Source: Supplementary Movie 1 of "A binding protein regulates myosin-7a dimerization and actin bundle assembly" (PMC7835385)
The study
The authors purify full-length Drosophila myosin-7a, an actin-based motor protein that is a monomer in isolation, and M7BP, a protein found in a screen for partners of its tail. They test what M7BP does to the motor, using purified proteins and cultured fly cells.

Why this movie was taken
It is part of the single-molecule assays with purified proteins; no cells are present. Actin filaments (red, Rhodamine-phalloidin) are attached to a PEG-coated coverslip through biotin and NeutrAvidin. GFP-tagged full-length myosin-7a (green) is added together with M7BP, which is unlabelled and so not visible. The methods give 20 nM of each protein, 150 mM KCl and 2 mM ATP for this type of assay. It is a single panel, imaged by TIRF microscopy, which shows only what is close to the glass. One frame every 10 s for 17 min. Scale bar 5 µm.

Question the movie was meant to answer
How does GFP-myosin-7a behave on surface-bound actin filaments over time when M7BP and ATP are present?

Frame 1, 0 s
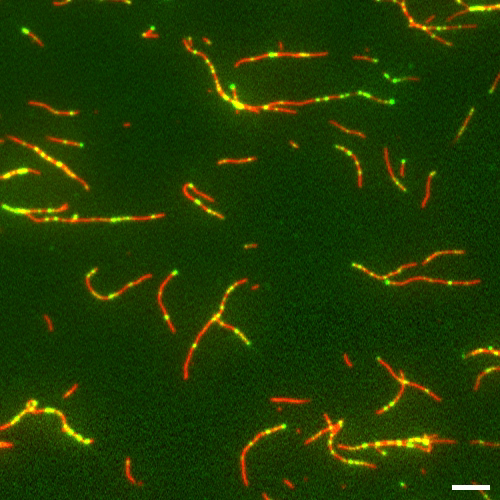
Purified myosin-7a is being offered fixed actin tracks, with ATP as fuel and unlabelled M7BP as its partner. Each actin filament is polar, and myosin-7a, like most myosins, steps toward the barbed end. Its tail carries MyTH4-FERM domains, and in earlier work the tail folds back on the head and inhibits the ATPase. A lone monomer has one head, so it should let go of actin after each step at 2 mM ATP, and 150 mM KCl weakens its grip further. The experiment asks whether M7BP, by binding the tail, lets the motor stay on actin and travel, perhaps by unfolding it and joining two or more motors.

At the first time point, GFP-myosin-7a is already on actin. It sits as discrete puncta along most long filaments, with little signal on the bare glass, so binding is actin-specific. Brightness varies widely, so the brightest spots probably hold several motors, especially where filaments cross or bundle. Several filaments carry a bright punctum at just one end, as on the short filament beside the long curved one. That would fit motors walking to the barbed end and lingering there, but polarity is unmarked and a single frame cannot show movement.

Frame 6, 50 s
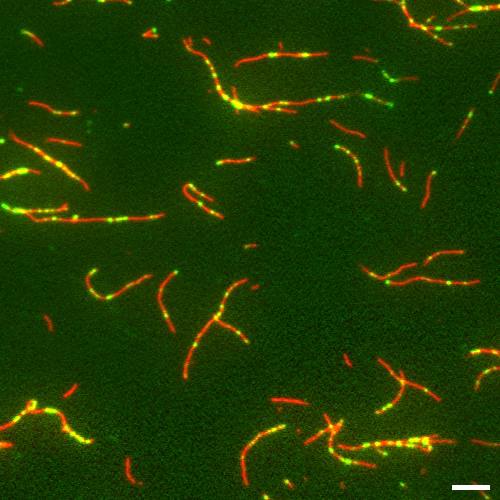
Myosin-7a is already walking: small groups on single filaments creep one way along actin while the large clusters at junctions and on bundles hold still. Both groups on the hairpin's lower arm advance about 0.4 µm toward its tip in 50 s, as do inner groups on the hooked filament and the lower curved one, about 4–10 nm/s. The filaments themselves do not shift, so the motors move on the actin. Slow stepping fits a motor that stays strongly bound through much of its cycle; in other work the M7BP-dimerised motor walks at about 8 nm/s [PMC12125552].

On the curved filament right of the short central one, an inner group closes the last 0.7 µm and merges with the tip group, as barbed-end-directed walkers would. On the short central filament motors build up at one end.

End binding is not permanent: the short filament beside the long curved one loses its punctum between 20 and 30 s, and a stub on the long filament loses its own by 40 s. A forked filament loses about 1 µm of its motor-rich end, so there the actin itself probably broke or came off the glass.

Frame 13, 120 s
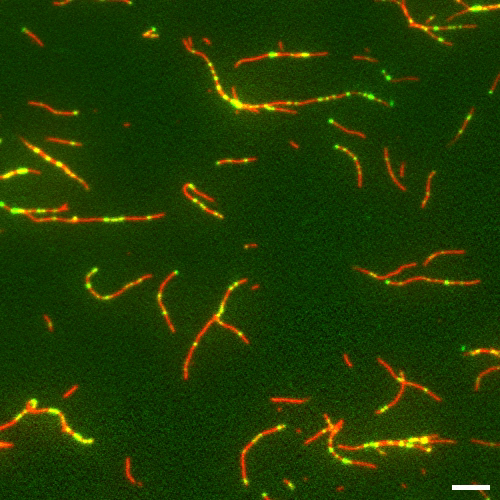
Myosin-7a groups keep walking one way along single filaments, while the largest clusters on bundles and junctions hold for another 70 s. On the hooked filament an inner group advances about 0.8 µm toward the hooked tip, and on the hairpin's lower arm the leading group moves about 0.6 µm tipward. On the upper arm of the central branched filament, groups shift roughly half a micron toward the free tip. Groups on one filament keep their order and direction, which chance rebinding would not readily produce. The still clusters probably carry many actin attachments, or bridge filaments and pull against each other.

Ends still need caution: motors appear at the bare end of one filament around 80 s and stay, but disappear from other ends. The curved filament near the lower edge gains a group at its lower end by 90 s, so it now carries motors at both tips; a single filament has only one barbed end, so one group probably bound from solution, unless two filaments overlap. The earlier build-up on the short central filament has also partly reversed. The long oblique filament loses its outer tip, by breakage or lifting from the glass.

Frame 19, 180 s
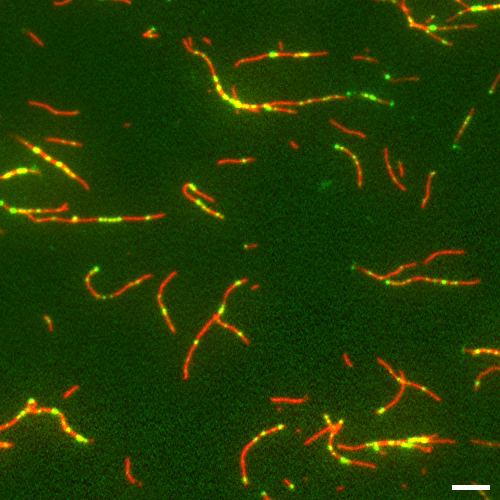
Myosin-7a keeps walking along filament interiors while ends gain and lose motors. On the hooked filament the inner group advances another 0.8 µm toward the tip, and on the curved filament with motors at its tip an inner group closes to within about 0.7 µm of it. On the branched filament's upper arm, the tip-side group moves about 0.4 µm toward the free end.

On the slender filament left of the central branched one, the end group disappears between 130 and 140 s while the group farther down remains and creeps about 0.3 µm along the same track, which favours detachment of a small assembly over motor bleaching or loss of the track. Several previously marked tips are bare by 180 s, yet others gain motors, including both upper tips of the crossed cluster near the lower edge, so ends are repeatedly occupied rather than permanently capped.

The long curved filament now has a gap in its actin, with motors on either side, so it probably broke, though local lifting remains possible. The oblique filament's outer tip has reappeared, so its earlier loss was probably lifting from the glass rather than breakage.

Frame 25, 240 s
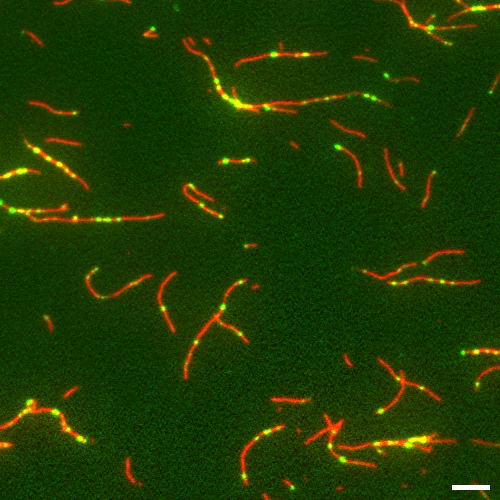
Myosin-7a now shows that actin can gain a large group of motors in one step, which then walks. On the short filament above the hairpin-shaped one, a bright punctum appears inside the filament between 180 and 190 s, then slides about 0.2 µm toward the nearer end by 240 s, near 4 nm/s. So sudden a gain favours a pre-formed multi-motor complex landing from solution, as M7BP-linked motors might, over gradual arrival by walking. A fainter group already on this filament has been walking the same way from its other end since the start, and a second group lands behind it by 230 s.

On the curved filament nearby, the inner group walks the rest of the way and merges with the tip group, while a second walker behind it lets go by 230 s. On the hairpin's lower arm one walker detaches by 190 s and the two that remain advance 0.4–0.6 µm, the leader to near the tip.

End groups still turn over: the long curved filament's tip group persists to 220 s and is gone by 230 s. Its actin is continuous again, so the earlier gap was probably lifting from the glass, not breakage as I suggested.

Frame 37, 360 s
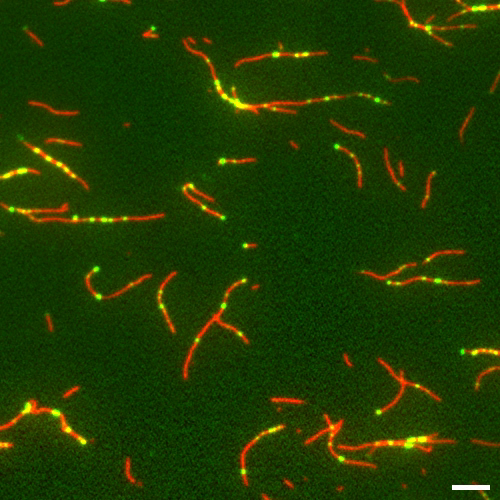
Myosin-7a gives especially clear evidence of directed walking: separate groups on one filament advance slowly the same way. On the lower curved filament, both groups shift about 0.6 µm toward the upper tip over 120 s, roughly 5 nm/s. The lower group is therefore leaving its own end, so it probably landed near the pointed end. Smaller, coherent shifts occur along the main axis of the central branched filament toward its upper tip, while the bright side-arm group stays and a faint walker from the junction creeps about 1 µm along the arm toward it. The hairpin's two lower-arm groups also shift tipward together, the leader reaching the tip. Such persistence suggests two or more heads working together, probably linked through M7BP, though no M7BP-free control is shown in this movie.

Motors also accumulate at the hooked tip, as expected if they linger at barbed ends. The short central stub instead brightens in a single step at 270 s and keeps its motors, so there they landed from solution. Release continues: the slender upper-right filament holds its end group to 350 s, then largely loses it by 360 s.

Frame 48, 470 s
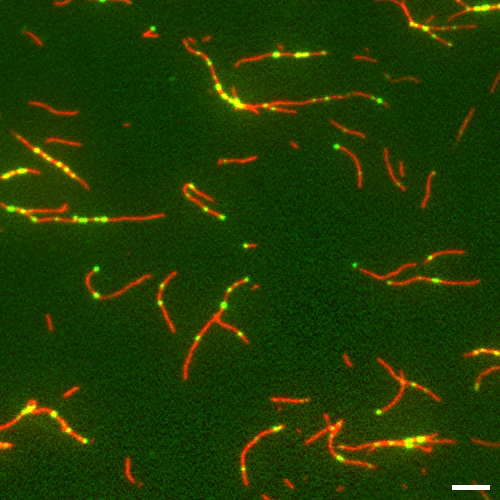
Myosin-7a keeps creeping along actin, and walkers now run into stationary groups. On the long left filament a group that has crept inward at about 8 nm/s closes on a motor group that has not moved, and stops beside it, so a held cluster can act as a roadblock. On the lower curved filament both groups advance again toward the upper tip, by about 0.7 and 0.3 µm in 110 s (3–7 nm/s). The two groups on the filament right of the hook shift the same way, and the hairpin's inner group advances toward its occupied tip, which holds still. On the short isolated filament above the lower curved one, a group lands by 370 s and drifts to the nearer end, a bind-then-walk sequence.

Arrival does not secure the motors. The short filament above the hairpin keeps its bright end group to 460 s and has lost it at 470 s, so abruptly that it probably detached as one linked assembly rather than motor by motor.

The forked filament at right adds a caution: the motor group at its outer tip repeatedly fades and returns as the loose actin swings, probably leaving the TIRF field. Some end losses I called release may be such lifting.

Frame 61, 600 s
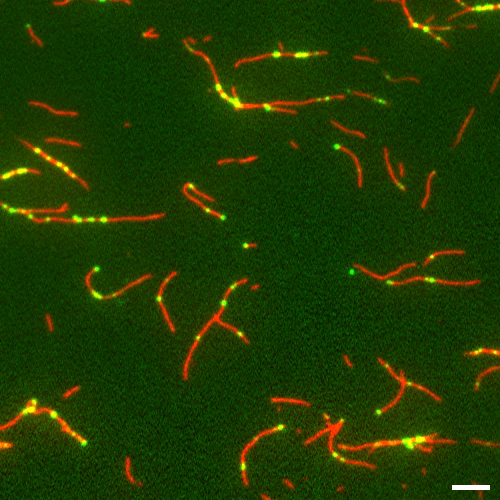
Myosin-7a groups keep walking at about 2–7 nm/s, and some are lost near the ends they reach. On the lower curved filament the leading group has come within a fraction of a micron of the upper tip, with the second group trailing more slowly. The lower strand of the forked filament shows a similar shift: a bright inner group moves about 0.6 µm toward the end where motors already sit.

On the central branched filament the tip group is gone while the two groups behind it advance 0.3–0.6 µm, so the same track both carries and sheds motors. Right of the hook, the leading group disappears and the follower moves on.

A fresh group appears on the short branch of the long filament by 520 s and stays, again suggesting landing as an assembly.

The forked filament's outer-tip group vanishes at 560 s and is back by 570 s, supporting lifting rather than release. The long filament's gap likewise closes and reopens, probably from lifting too, though a break with a loosely held end remains possible.

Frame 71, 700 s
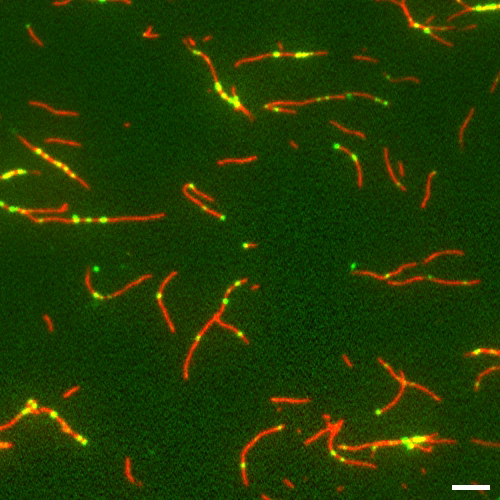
Myosin-7a groups keep creeping, and arrival at an end again fails to secure them. On the central branched filament the two upper groups advance about 0.8 and 0.3 µm tipward in 100 s, while the side-arm group stays. On the lower curved filament the leading group reaches the upper tip and lets go between 640 and 650 s, leaving only a dimmer, stationary group about half a micron short of the tip, as the second group trails slowly. On the curved filament with motors at its tip, a group lands by 610 s and walks about 0.7 µm tipward by 690 s (8–9 nm/s). At 700 s it brightens sharply, too newly to tell lasting recruitment from a passing visitor.

The forked filament loses most of its lower-strand end group. The group I described as staying on the long filament's short branch largely vanishes by 630 s.

Between 680 and 700 s the long filament parts beside its motor-rich junction, and the remaining stub swings aside. This looks like true severing; photodamage or motor-generated strain could cause it.

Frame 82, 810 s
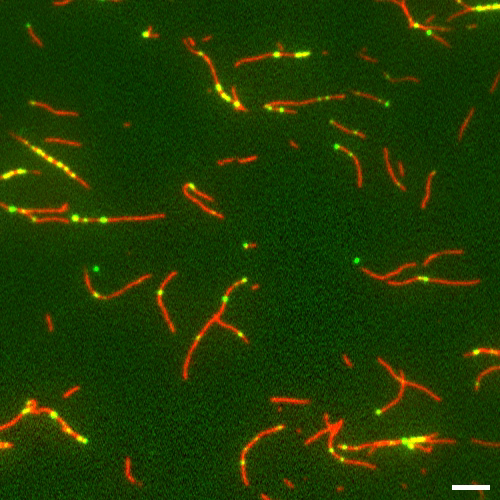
Myosin-7a groups go on walking and unloading while some actin tracks come loose or part. On the central branched filament the leading group advances about 0.9 µm in 110 s (8 nm/s) to reach the upper tip; the follower moves about 0.3 µm and the side-arm group stays. Part of that upper arm leaves the TIRF field at 740–750 s and is back at 760 s with its motors, so the track lifts without losing its load. On the curved filament with motors at its tip, the inner group walks another 0.4 µm tipward. The hairpin loses its tip group in one step between 740 and 750 s, as another lands on a V-shaped actin stub at 760 s, fitting linked motors that come and go together.

The long left filament parts beside a motor group. The short motor-free filament above the hairpin has flickered dim at one point since about 500 s, so lifting explains its gap as well as a break does; neither motor strain nor photodamage is singled out.

The hooked and forked filaments each have a motor group just off the visible actin end. The hook's is stationary, so my reading of it as barbed-end lingering is doubtful: it may be stuck to glass or on dim actin.

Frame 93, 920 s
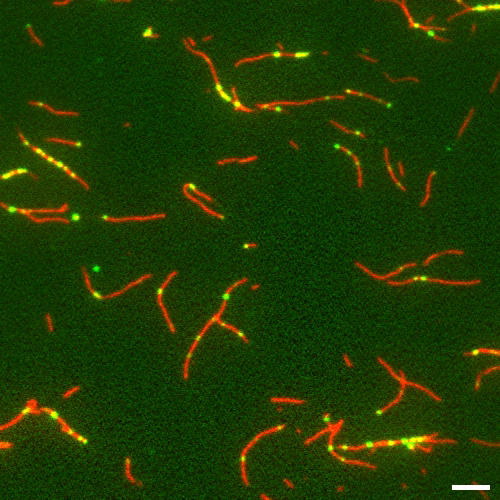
Myosin-7a again reaches filament ends and then lets go. On the hairpin's lower arm, a group creeps about 1 µm to the free tip in 110 s (roughly 9 nm/s). On the central branched filament, the leading group waits at the upper tip until 910 s and is gone at 920 s, though the actin remains; its follower advances about 0.3 µm. Motors still land from solution: fresh groups appear on the branched filament's lower arm from 860 s and begin to creep toward the junction, the same way as every earlier walker on that axis, and a bright group sits at the end of the short filament above the left bundle in the 920 s frame.

On the long left filament, the actin between two motor groups fades from 880 s and is lost by 920 s, yet the group at the outer side of the gap stays put. As near the hook, that group is probably held on glass or on undetected actin, so not every stationary group is a stalled walker.

The short motor-free filament's dim point recovers only partly by 860 s, so a break and local lifting both remain possible there.

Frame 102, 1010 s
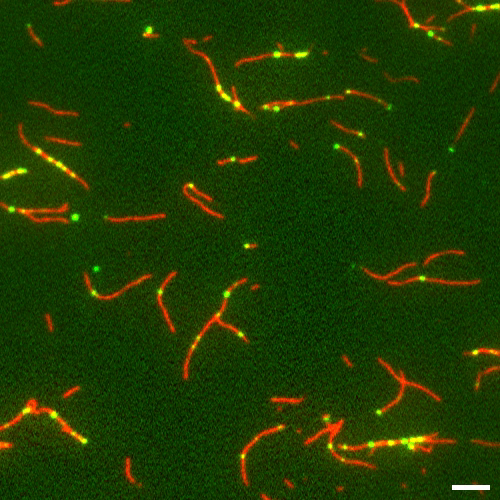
Myosin-7a ends the movie as it has behaved throughout: groups land, creep a few nanometres per second and let go, while large internal assemblies persist. On the hairpin, the group at the lower tip is gone by 930 s although the actin stays, so its stay there was brief. The group that had just landed above the left bundle is also gone by 930 s, a visit of about one frame.

A new group appears abruptly inside the short filament above the hairpin at 970 s and walks about 0.3 µm by 1010 s (7 nm/s), the same way earlier groups went on this filament, as fixed actin polarity would dictate. Walking continues on the short filament below the long one, where a group moves roughly 0.5 µm toward the nearer end. On the central branched filament the bright upper group advances only about 0.3 µm while a fresh, dimmer one below it covers about 0.9 µm (9 nm/s), so speeds vary on one track.

On the curved filament with motors at its tip, the leading inner group disappears by 960 s, still well short of the tip, so it probably detached. The forked filament's outer group still flickers and shifts position as its loose end moves, so that is not binding turnover. Long-lived, multi-motor walking fits M7BP linking heads together, but proving it needs the M7BP-free control.

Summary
Myosin-7a is slow and holds actin strongly. A lone monomer should release after each step at 2 mM ATP, so sustained travel implies several heads sharing the load, probably linked through M7BP. From 0 s, motors sit as puncta on actin and rarely on glass, and many groups on single filaments are already creeping one way, at a median near 5 nm/s and up to about 10. Large groups on bundles and junctions stay. From 180 to 1010 s, a group on the lower curved filament moves about 3 µm away from its lower end. From 0 to 1010 s, groups on the filament right of the hook and on the fork's lower strand each move about 3.5 µm, averaging 3–4 nm/s. Groups that reach ends may linger or leave: the hairpin's tip group is lost at 750 s and its successor by 930 s. Fewer groups are walking late in the movie, and total motor signal falls by about 40% while actin stays nearly constant. Several tracks part late, one at 680–700 s.

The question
With M7BP and ATP, GFP-myosin-7a lands on surface-bound actin, stays for minutes and, in many groups, moves slowly one way along the filament before stalling, dimming or leaving. The movie answers this clearly for the behaviour. On almost every filament carrying several walkers all go the same way, as fixed actin polarity dictates, while neighbouring groups and the actin hold still, which excludes stage drift. It answers the mechanism only partly. Polarity is unmarked, so barbed-end movement is inferred, and M7BP is invisible. The M7BP-free control is in the paper's Supplementary Movie 2: GFP-myosin-7a alone touches actin only now and then, without travelling, whereas with M7BP-mCherry it decorates actin and colocalises with M7BP. Later papers describe M7BP as dimerising the motor, which walks at about 8 nm/s [PMC12125552; PMC12402077]. Motor number per group is not shown here. Some stationary groups may be stuck to glass, and lifting of actin mimics some losses.

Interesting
1. Walkers catch stationary groups and stop. On the long left filament a group walks nearly 4 µm at about 8 nm/s and halts beside a fixed cluster by 470 s; faint walkers likewise vanish at the side-arm group. So motors gather into fewer, compact spots partly by catching up, alongside bleaching or detachment. Brighter groups tend to move more slowly, perhaps because more heads are bound or they bridge filaments. Confident of the catching up, unsure why fixed groups stay. Test: two-colour motors and bleaching-step counts, with and without M7BP.

2. Bright groups arrive and vanish within one 10 s frame, for example above the hairpin (180–190 s, 460–470 s). Linked motors may bind and release as a unit. Moderately sure, since lifting could explain some losses. Test: label M7BP and measure how dwell time depends on motor number.

3. Actin parts beside motor-rich sites, including the long filament (680–700 s) and the left filament (by 780 s, and again by 920 s). Motors pulling against anchored actin could strain it, but photodamage is as likely. Low confidence. Test: compare breakage without motors, without ATP and at lower illumination.

